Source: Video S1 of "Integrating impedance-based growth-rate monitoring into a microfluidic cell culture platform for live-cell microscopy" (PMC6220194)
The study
The authors build a microfluidic chip in which budding yeast (Saccharomyces cerevisiae) are held in a gap of about 4 µm between square PDMS pads (150 µm side) and a glass slide, under constant medium flow. Electrodes downstream count cells leaving the pads, and a microscope can image the cells under them.

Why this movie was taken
To test fluorescence imaging in the chip. Three strains were mixed in equal ratios and cultured together in synthetic defined medium at 30 °C. Each carries one protein fused to the same fluorophore, Citrine: Vph1 (vacuolar membrane), Cdc12 (bud neck) or Whi5 (moves between cytoplasm and nucleus with the cell cycle). The frames are a single greyscale view, apparently the Citrine channel, so strains are not colour-coded. Imaging was with a 40× NA 0.75 objective through 200-µm-thick glass. Frame interval and scale are not stated; no clock or scale bar is visible in the first and last frames.

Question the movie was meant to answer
What can be seen of the three tagged strains, and of where the signal lies in their cells, over time under a pad?

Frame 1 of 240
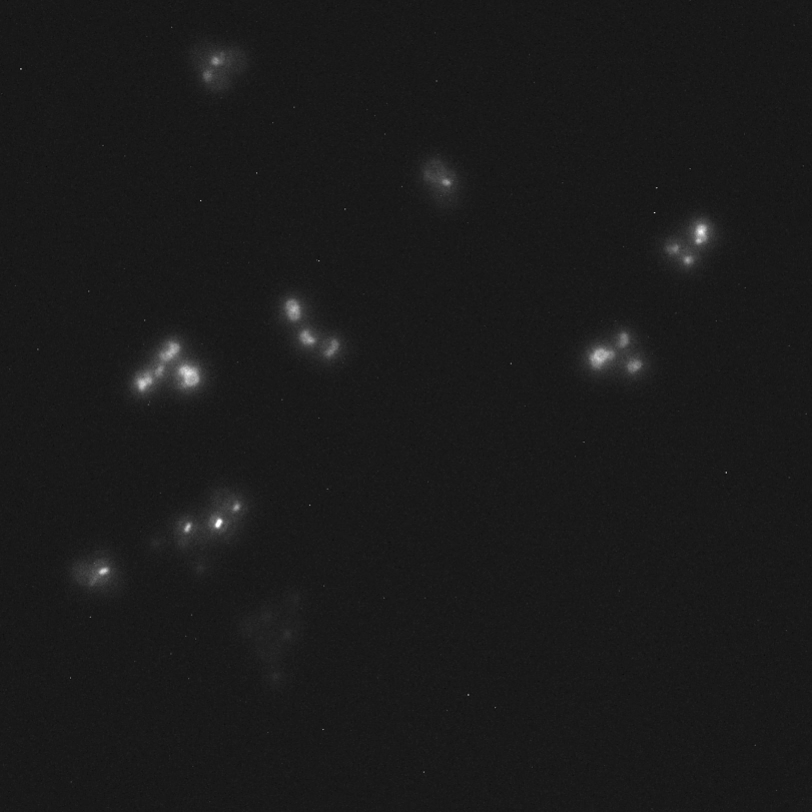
Small founder groups of budding yeast sit in the gap between pad and glass, fed by flowing medium, and three Citrine-tagged proteins report different parts of their growth and division. Vph1, a membrane subunit of the vacuolar proton pump, outlines the acidic storage and recycling organelle that each bud inherits from its mother. Cdc12 is a septin, which assembles with its partners into a collar at the bud neck that scaffolds cytokinesis. Whi5 represses the G1/S transcription programme from the nucleus until Cln-Cdk1 phosphorylation drives its export at Start. The movie asks whether these patterns stay readable as the mixed strains grow together.

With one fluorophore, location and brightness must identify the strain. Four bright groups of about three or four cells are probably Vph1: their signal fills lobed or ring-like bodies, as in the close-up, where one cell's vacuole has a dimmer lumen. Cells with a short, intense bar over faint cytoplasm fit Cdc12, the bar being a septin collar seen edge-on, so those cells are probably budded. One very dim group with three or so faint round spots is probably Whi5, a scarce protein, with the spots suggesting G1 nuclei. Two more faint spots beside the nearest Cdc12 group are probably a second, smaller Whi5 founder. The small groups suggest that growth under the pad is at an early stage.

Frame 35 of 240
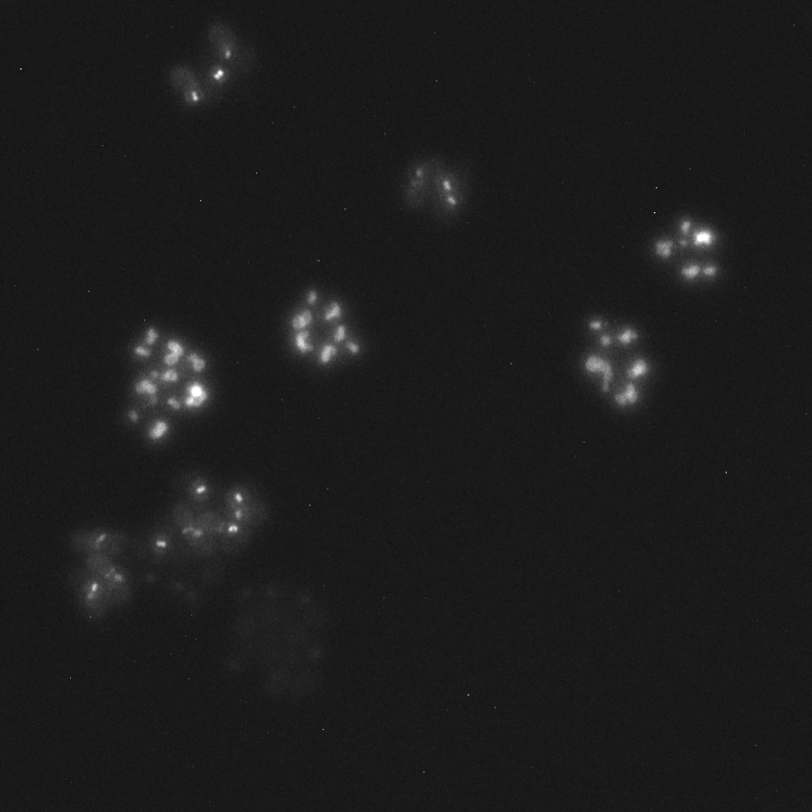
All three strains are growing and dividing under the pad, and each tag now shows part of the cell cycle. The Vph1 groups have roughly doubled, from about 20 to about 44 vacuolar bodies, although lobed vacuoles make exact counts unreliable. In the largest group, one mother's vacuole put out a long tail that swelled at its far end, then resolved into a round vacuole and a separate daughter vacuole. This looks like vacuole inheritance; in other work, Myo2 carries such segregation structures along actin cables into the bud.

In the Cdc12 groups, several bars split into dimmer pairs while neighbouring necks stayed single and bright, and fresh bars then appeared. That fits the septin collar dividing into two rings at cytokinesis, then new collars at later buds, with cells out of step.

The dim, probable Whi5 group has spread, its faint spots coming and going, consistent with nuclear entry and exit. The second, smaller Whi5 patch beside the Cdc12 cells has grown too, with its own changing spots.

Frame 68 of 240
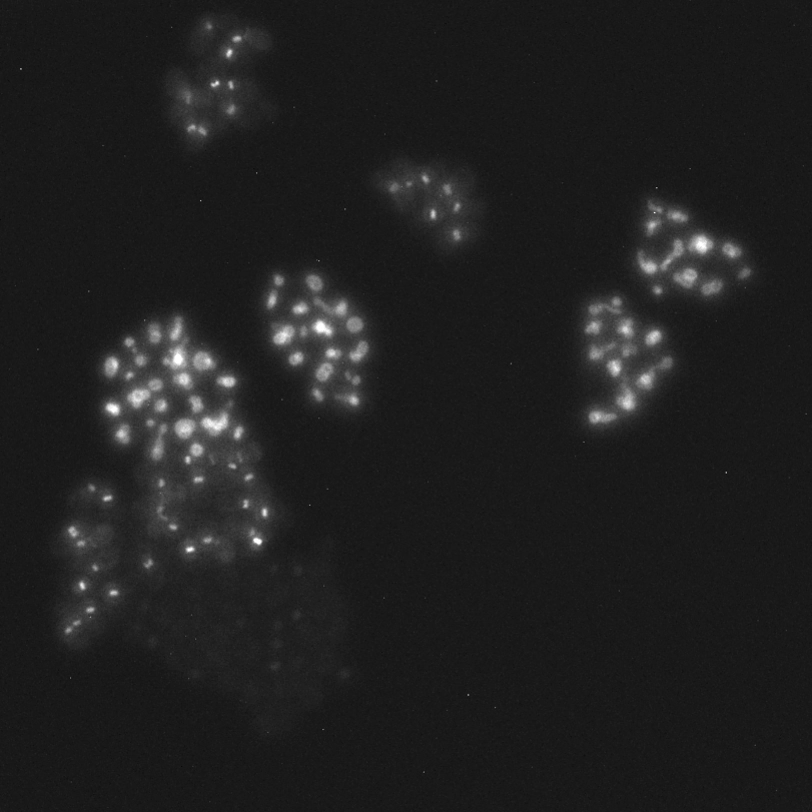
Confined under the pad, the founder groups grow outward as clonal patches and have begun to meet. The Vph1 groups have again at least doubled in vacuolar bodies, so growth shows no obvious slowing. The largest Vph1 group now abuts a Cdc12 group, yet vacuoles and neck bars meet at a sharp border, probably because trapped daughters stay beside their mothers.

One Vph1 mother did not keep pace. In the lower right-hand group, a large lobed vacuole vanished between one image and the next midway through, while its neighbours stayed put around a cell-sized gap. That cell probably lost its vacuolar signal, as a dying cell might, though it could have been swept away.

Some vacuoles elsewhere show round outlines with dimmer lumens, while others carry tails or paired lobes. These shapes fit fusion, fission and inheritance in unsynchronised cells, though sharpening focus may help reveal the rings.

In the outer Cdc12 group, one bar brightened, widened into a pair and faded before a single bright bar returned nearby. Another neck stayed marked throughout.

The two probable Whi5 patches have merged into one dim sheet, whose changing spots suggest scattered G1 entry and exit.

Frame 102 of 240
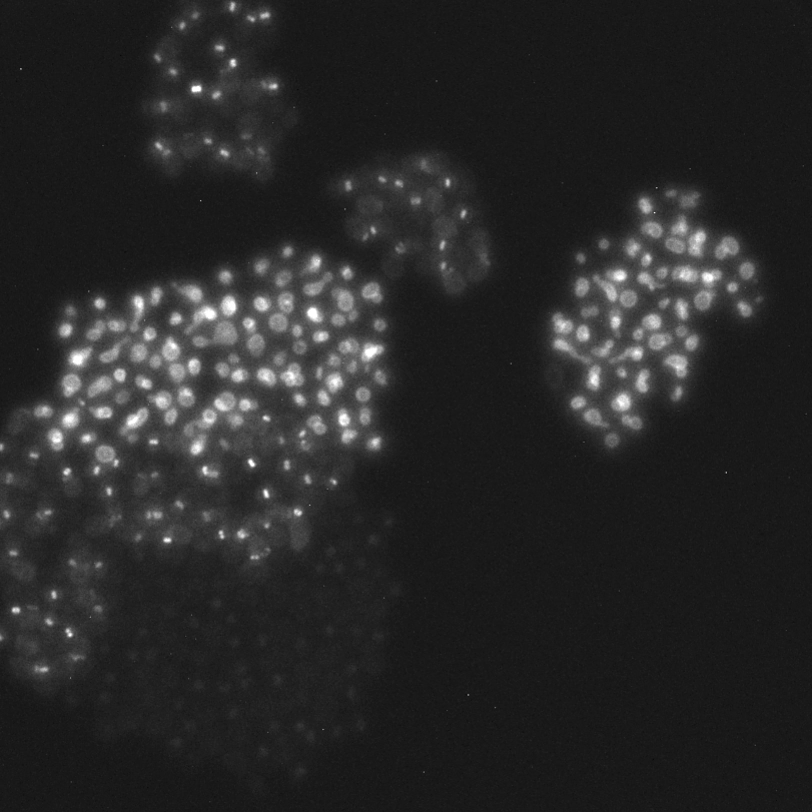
Growth has turned separate clones into a connected, crowded layer. Vacuolar bodies have again roughly doubled, and the two left-hand Vph1 groups met and then closed into one block, as did the right-hand pair. Strain identity survives these mergers, but the boundary between same-strain founders does not.

As cells are added inside the patches, they push their neighbours outward. The two lower Cdc12 groups have joined into a band between Vph1 and Whi5 cells, and the outer one has shifted toward the edge of the field. The Vph1–Cdc12 border is now ragged, with a few vacuoles among neck bars, so confinement limits mixing without preventing it.

At the lower tip of the right-hand group, a vacuole sent out a tail with a swollen end, then a separate small vacuole stood there, consistent with inheritance by an outward bud. On the same group's inner margin, where a Vph1 vacuole had vanished, a dim round cell now sits and has not visibly divided while its neighbours multiplied.

Cdc12 cells include bright single bars, split pairs and rounded cells with no bar, the last probably unbudded, so crowding has not visibly synchronised or stopped division.

The probable Whi5 sheet now shows many scattered round spots, fitting more G1 nuclei as cells multiply, though sharper focus helps reveal them.

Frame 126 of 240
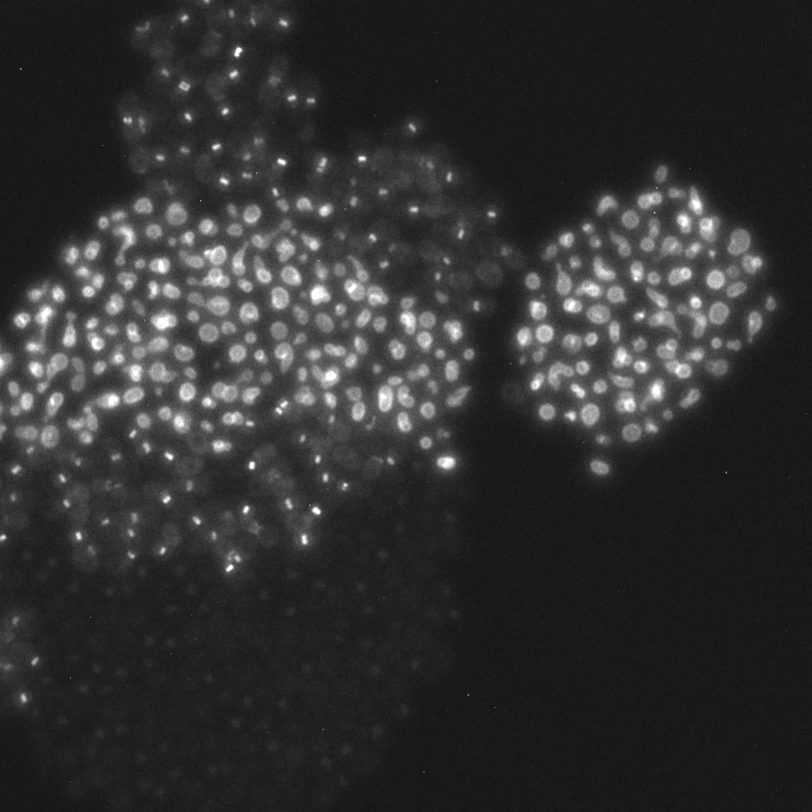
Growth throughout the patches is now moving whole clones, because each new cell pushes those outside it and displacement adds up toward the edge. Vph1 vacuolar bodies have risen by roughly half in this shorter interval, so growth still shows no obvious slowing. The left Vph1 block met the middle Cdc12 group first, then the upper one, as those two Cdc12 groups joined. The right-hand Vph1 group filled its notches into a compact disc and has almost reached the Cdc12 cells.

The lower Cdc12 band did not stay joined: its outer part has been carried mostly out of view, with dim, probable Whi5 cells now between the pieces. Expanding neighbours probably pushed them apart.

At the lower tip of the right-hand group, the daughter vacuole already standing there stayed separate. A different, inner vacuole then sent a long tail toward it that stopped short, and a small body was left between the two, consistent with inheritance by a new bud squeezed in behind the tip cell. Single and paired Cdc12 bars still coexist, so division remains unsynchronised.

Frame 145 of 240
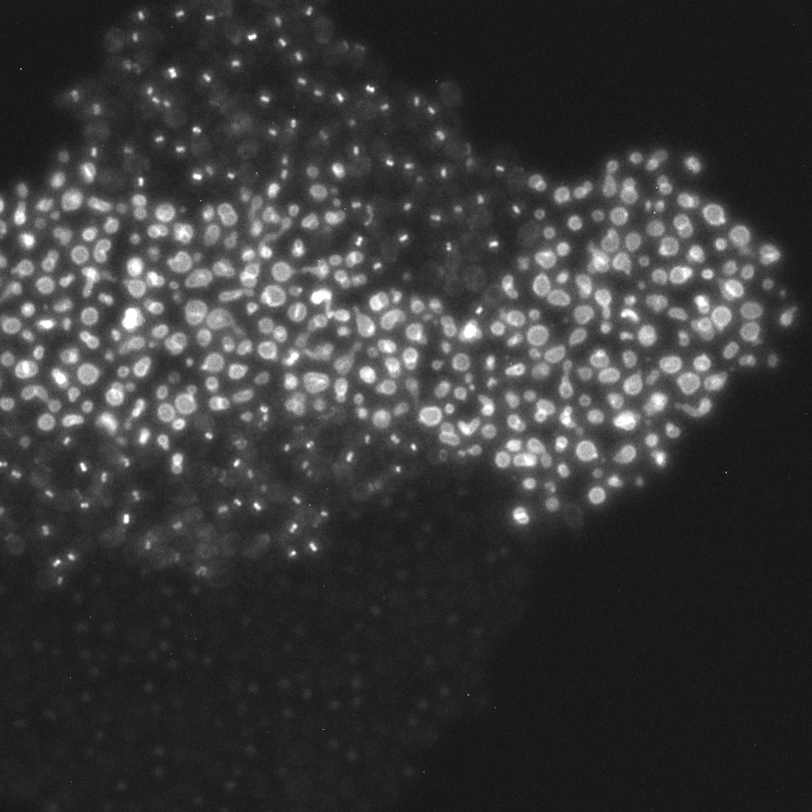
Growth has closed the last gap between the Vph1 founders. The right-hand disc and left-hand block first touched, then fused into one continuous belt across the field, with no visible seam between clones. Cdc12 cells above the junction are now wedged between two Vph1 lobes, while their own patch has broadened into a wide sheet. Neighbours probably resist movement inward, so the left part of the Vph1 belt is being pushed out of view, along with the isolated Cdc12 fragment. Counts in view therefore no longer measure growth.

On the lower border, one vacuole stretched into a chain reaching among Cdc12 cells, then resolved into separate round bodies. This fits vacuole inheritance by a daughter growing across the strain boundary, a small step toward mixing.

Single bars and split pairs still coexist. A small beaded ring appeared briefly among the Cdc12 cells, probably a septin collar seen end-on in a tilted bud. The probable Whi5 sheet spread sideways, keeping its scattered, G1-like spots.

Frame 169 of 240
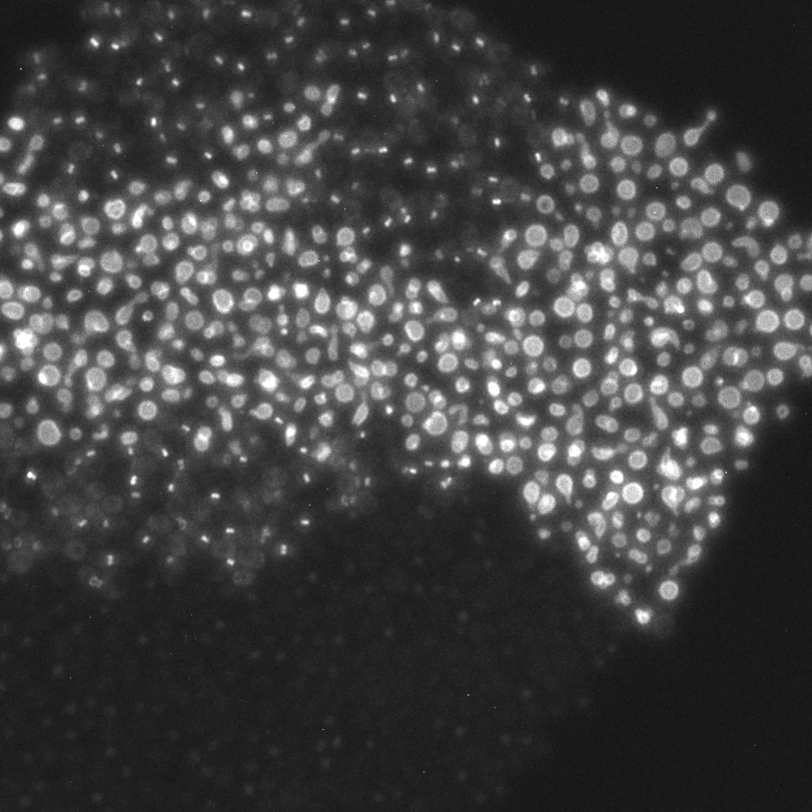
Growth is now channelled by which neighbours can yield. The right-hand Vph1 lobe, hemmed in by the belt and the Whi5 sheet, has spread into open space: one side reached the edge of the field, while its lower end advanced steadily into a wedge along the Whi5 margin. The dim cell that has sat on this group's margin since before the strains merged, with no visible bar or vacuole, now rides at the front of the tip. It has stayed a single cell through several doublings of its neighbours, so it is probably arrested or dead and simply pushed along. The probable Whi5 sheet also expanded, with faint spots still scattered.

The Vph1–Cdc12 border has become more interlocked. A tongue of Vph1 cells pushed up into the upper Cdc12 sheet, and below the belt a thin line of neck bars now lies between Vph1 and Whi5 cells. Local pushing probably folds these borders without dispersing clones.

At the outer Vph1 edge, one vacuole sent a thin tail ending in a small swelling, consistent with inheritance by an outward bud. Single and paired Cdc12 bars persist, so crowding still shows no visible block to division.

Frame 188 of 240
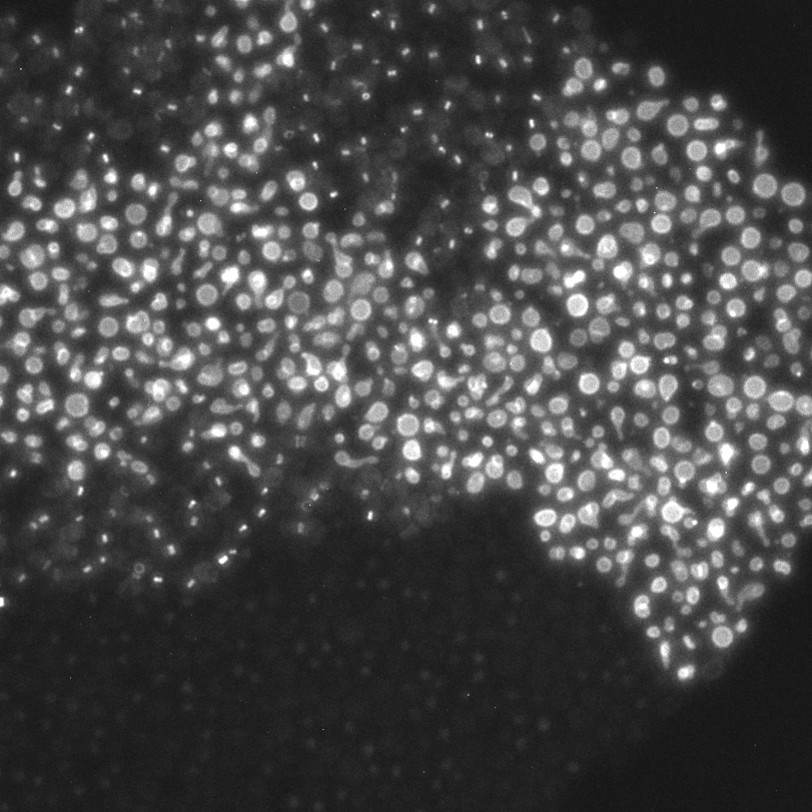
Growth is turning small irregularities in the strain border into large ones. The tongue of Vph1 cells advanced step by step to the top edge of the field, cutting the upper Cdc12 sheet in two within view. Its cells probably did not migrate, since yeast lacks motility: division in and behind the tongue, with the whole layer moving outward, would stretch an early bulge into a strand. The Cdc12 wedge between the two Vph1 lobes narrowed as Vph1 cells closed in on both sides.

The right-hand Vph1 lobe filled more of the open space, and its tip kept advancing along the expanding Whi5 sheet. A Vph1 cell has overtaken the dim cell, which now sits on the tip's outer flank, still undivided; this fits a passive cell bypassed by growing neighbours.

Below the belt, most of the thin line of neck bars gave way to dim rounded cells, probably Cdc12 cells between collars, though focus could hide some. Elsewhere single bars, split pairs, small end-on rings and tailed vacuoles coexist, so the strains keep dividing out of step.

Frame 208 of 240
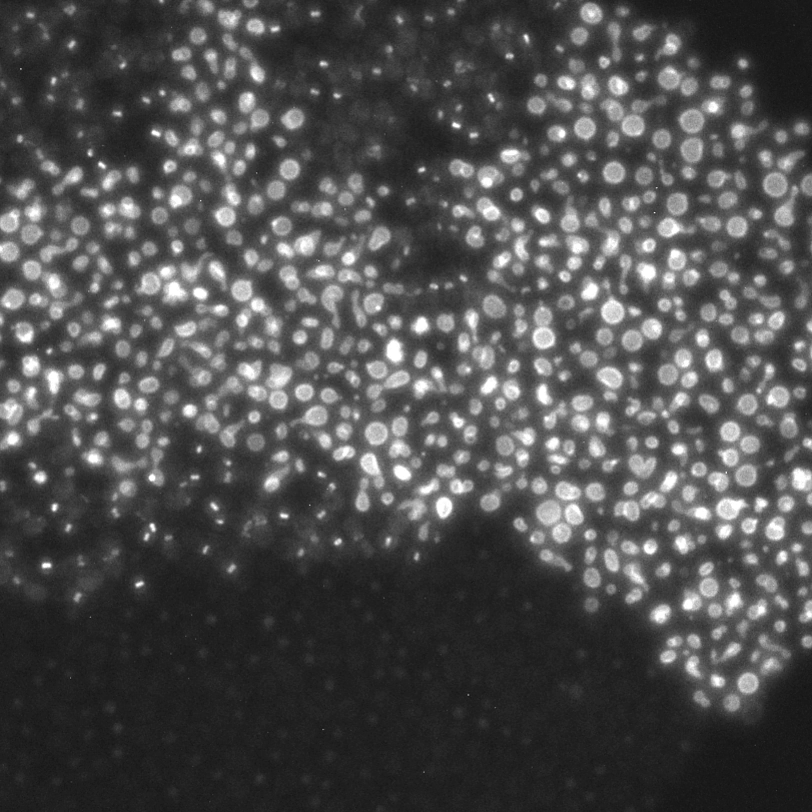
Vph1 cells continue to divide and squeeze the Cdc12 cells caught between their lobes. The tongue that split the upper Cdc12 sheet is now more densely filled and has shifted away from the wedge, so its growth adds bulk as well as length. The right-hand lobe crept inward from the other side, narrowing the wedge to a dim pocket with a row of neck bars along its base.

Below the belt, bright bars reappeared late in the interval where dim rounded cells had dominated. This supports reading those cells as Cdc12 cells between collars, now rebudding, although focus may contribute. Vph1 vacuoles also poke farther into this band, extending the interlocking.

The right-hand lobe and the Whi5 sheet still advance into open space. Inside the belt, tailed vacuoles and tight clusters of small lobes came and went, consistent with inheritance and with fission or fusion, though overlapping cells could mimic clusters.

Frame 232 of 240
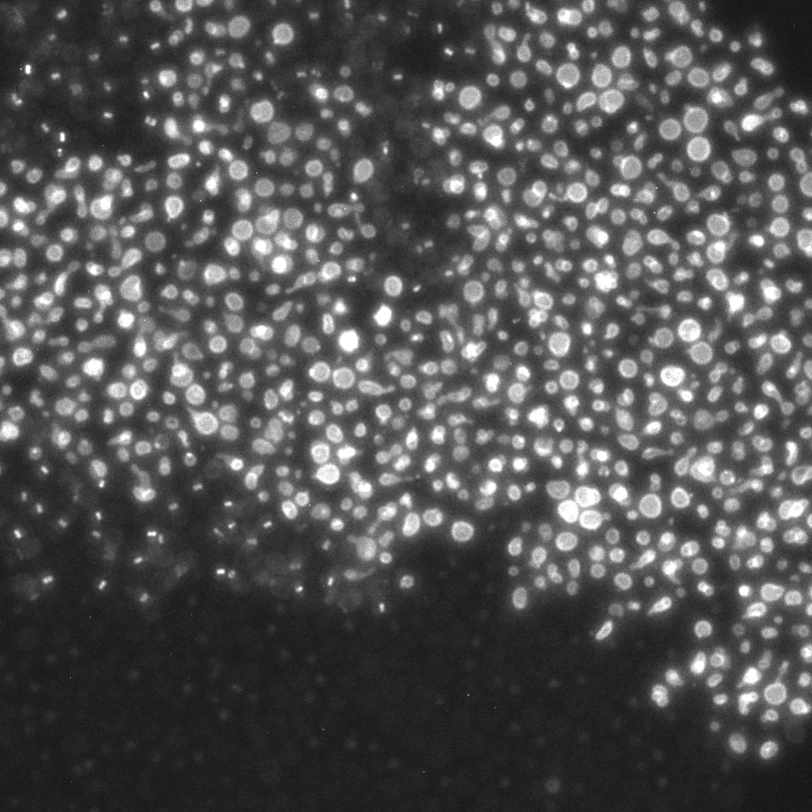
Vph1 cells keep closing on the trapped Cdc12 cells, drawing the wedge into a narrow strip. Its basal row of about four neck bars held through most of the interval, then broke up late, with single bars left scattered among vacuoles that had moved in. The Cdc12 cells there are probably being displaced while they go on budding.

Displacement still adds up outward: one cell in the probable Whi5 sheet travelled steadily toward the outer edge, farther than the nearby Vph1 border moved. Its compact spot also grew brighter at each step, well above neighbouring nuclei, so it is not ordinary Whi5 entry; an unhealthy, autofluorescent cell is one possibility. The right-hand lobe is fraying. Its tip advanced while a bay of dim, probably Whi5, cells opened behind it, leaving a few Vph1 cells nearly isolated. The undivided dim cell stays on the tip's outer flank.

Two vacuolar bodies in the belt stayed intense and solid while being carried sideways, one rounding up from an elongated shape. They may be compact clusters of lobes, stacked cells or ailing cells. Elsewhere tailed vacuoles and fresh neck bars show division continuing.

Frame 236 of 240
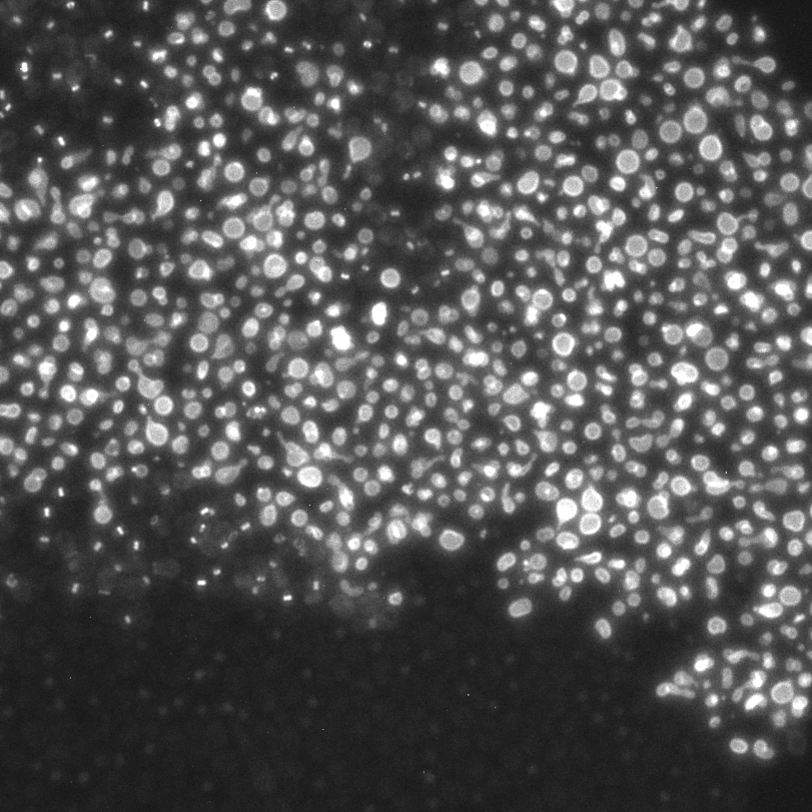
The whole layer is expanding from within, since dividing cells throughout it add area. Near the tip of the Cdc12 wedge, Vph1 cells barely moved, while Vph1 cells farther left travelled progressively farther outward and those on the right moved the opposite way, stretching the belt by roughly 6% in one image step. That gradient fits growth spread across the patch rather than confined to its rim. The brighter cell in the Whi5 sheet is no longer visible, probably carried out of view.

Many Vph1 vacuoles now taper into tails. In the left belt, one reaches a small round body, consistent with inheritance. Near the belt's upper edge, a compact, intense vacuole was replaced by a larger ring with a dimmer lumen, probably clustered lobes fusing, though a change in focus or stacking could look similar. The intense body that had been round is now lobed, favouring clustered or stacked vacuoles there.

Several neck bars still lie among the vacuoles at the wedge base, so Cdc12 cells persist there and some are probably budded. The right-hand lobe's tip hardly advanced.

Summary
Trapped under the pad, budding yeast turned a few founder cells into a crowded layer, because daughters stayed beside their mothers and pushed older cells outward. At frame 1, small groups already showed three signal patterns: Vph1 on vacuoles, Cdc12 collars at bud necks, and two very dim patches with round spots, probably Whi5. Vph1 bodies roughly doubled about every 30 frames to frame 102. From 145 to 236, when cells leaving view made counts unreliable, the layer's internal spreading still implied a doubling of area about every 36 frames, so growth showed no clear slowing.

Vacuoles repeatedly sent out tails that resolved into separate bodies, consistent with inheritance. Single Cdc12 bars, split pairs and cells without bars coexisted throughout, so division stayed unsynchronised. Patches began touching by 68, and Vph1 founders formed a continuous belt by 145. From 169 to 188, a Vph1 tongue split the Cdc12 sheet in view. By 208–236, Vph1 cells were squeezing the remaining Cdc12 wedge, whose neck bars became scattered among vacuoles.

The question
The movie answers this partly, and clearly for two strains. Vph1 marks vacuole outlines, tails and lobes, and stays recognisable from frame 1 to 236. Cdc12 is readable as neck bars that appear, split and vanish, best seen at 102 and 145, so the chip resolves organelle inheritance and septin cycling within growing patches. Whi5 is weak: scattered spots at 102–208 fit G1 nuclei, but entry and exit could not be followed reliably in single cells. The 240 frames hold only about 50 distinct images, roughly seven per doubling, so brief steps are missed. Strain identities rest on pattern and brightness alone. Cdc12 cells between collars can resemble Whi5 cells, especially at strain borders.

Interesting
1. One Vph1 mother's large vacuole vanished between 54 and 59. A dim cell then appeared in the gap and was carried along the lobe to 236 without dividing, through more than four doublings of its neighbours. Death of that mother is my best guess; that the two are the same cell is likely but not certain. Bright-field images and a death stain would test it.

2. Strain borders folded into tongues and wedges (145–208), although yeast cannot crawl. Division and pushing probably amplify small bulges, and displacement that grew with distance across the layer supports this. I am fairly confident of the folding, less so of the mechanism. Tracking lineages, including in single-strain layers, would separate pushing from growth-rate differences.

3. Vph1 vacuoles look mostly compact early and more often like rings with dim lumens later (145–236). Part of this is focus: septin collars also look broader in roughly the first 50 frames than after 83. Round vacuoles kept a similar diameter, so any real change is modest and its cause unknown. Confocal stacks during medium switches, with fusion mutants, would test it.

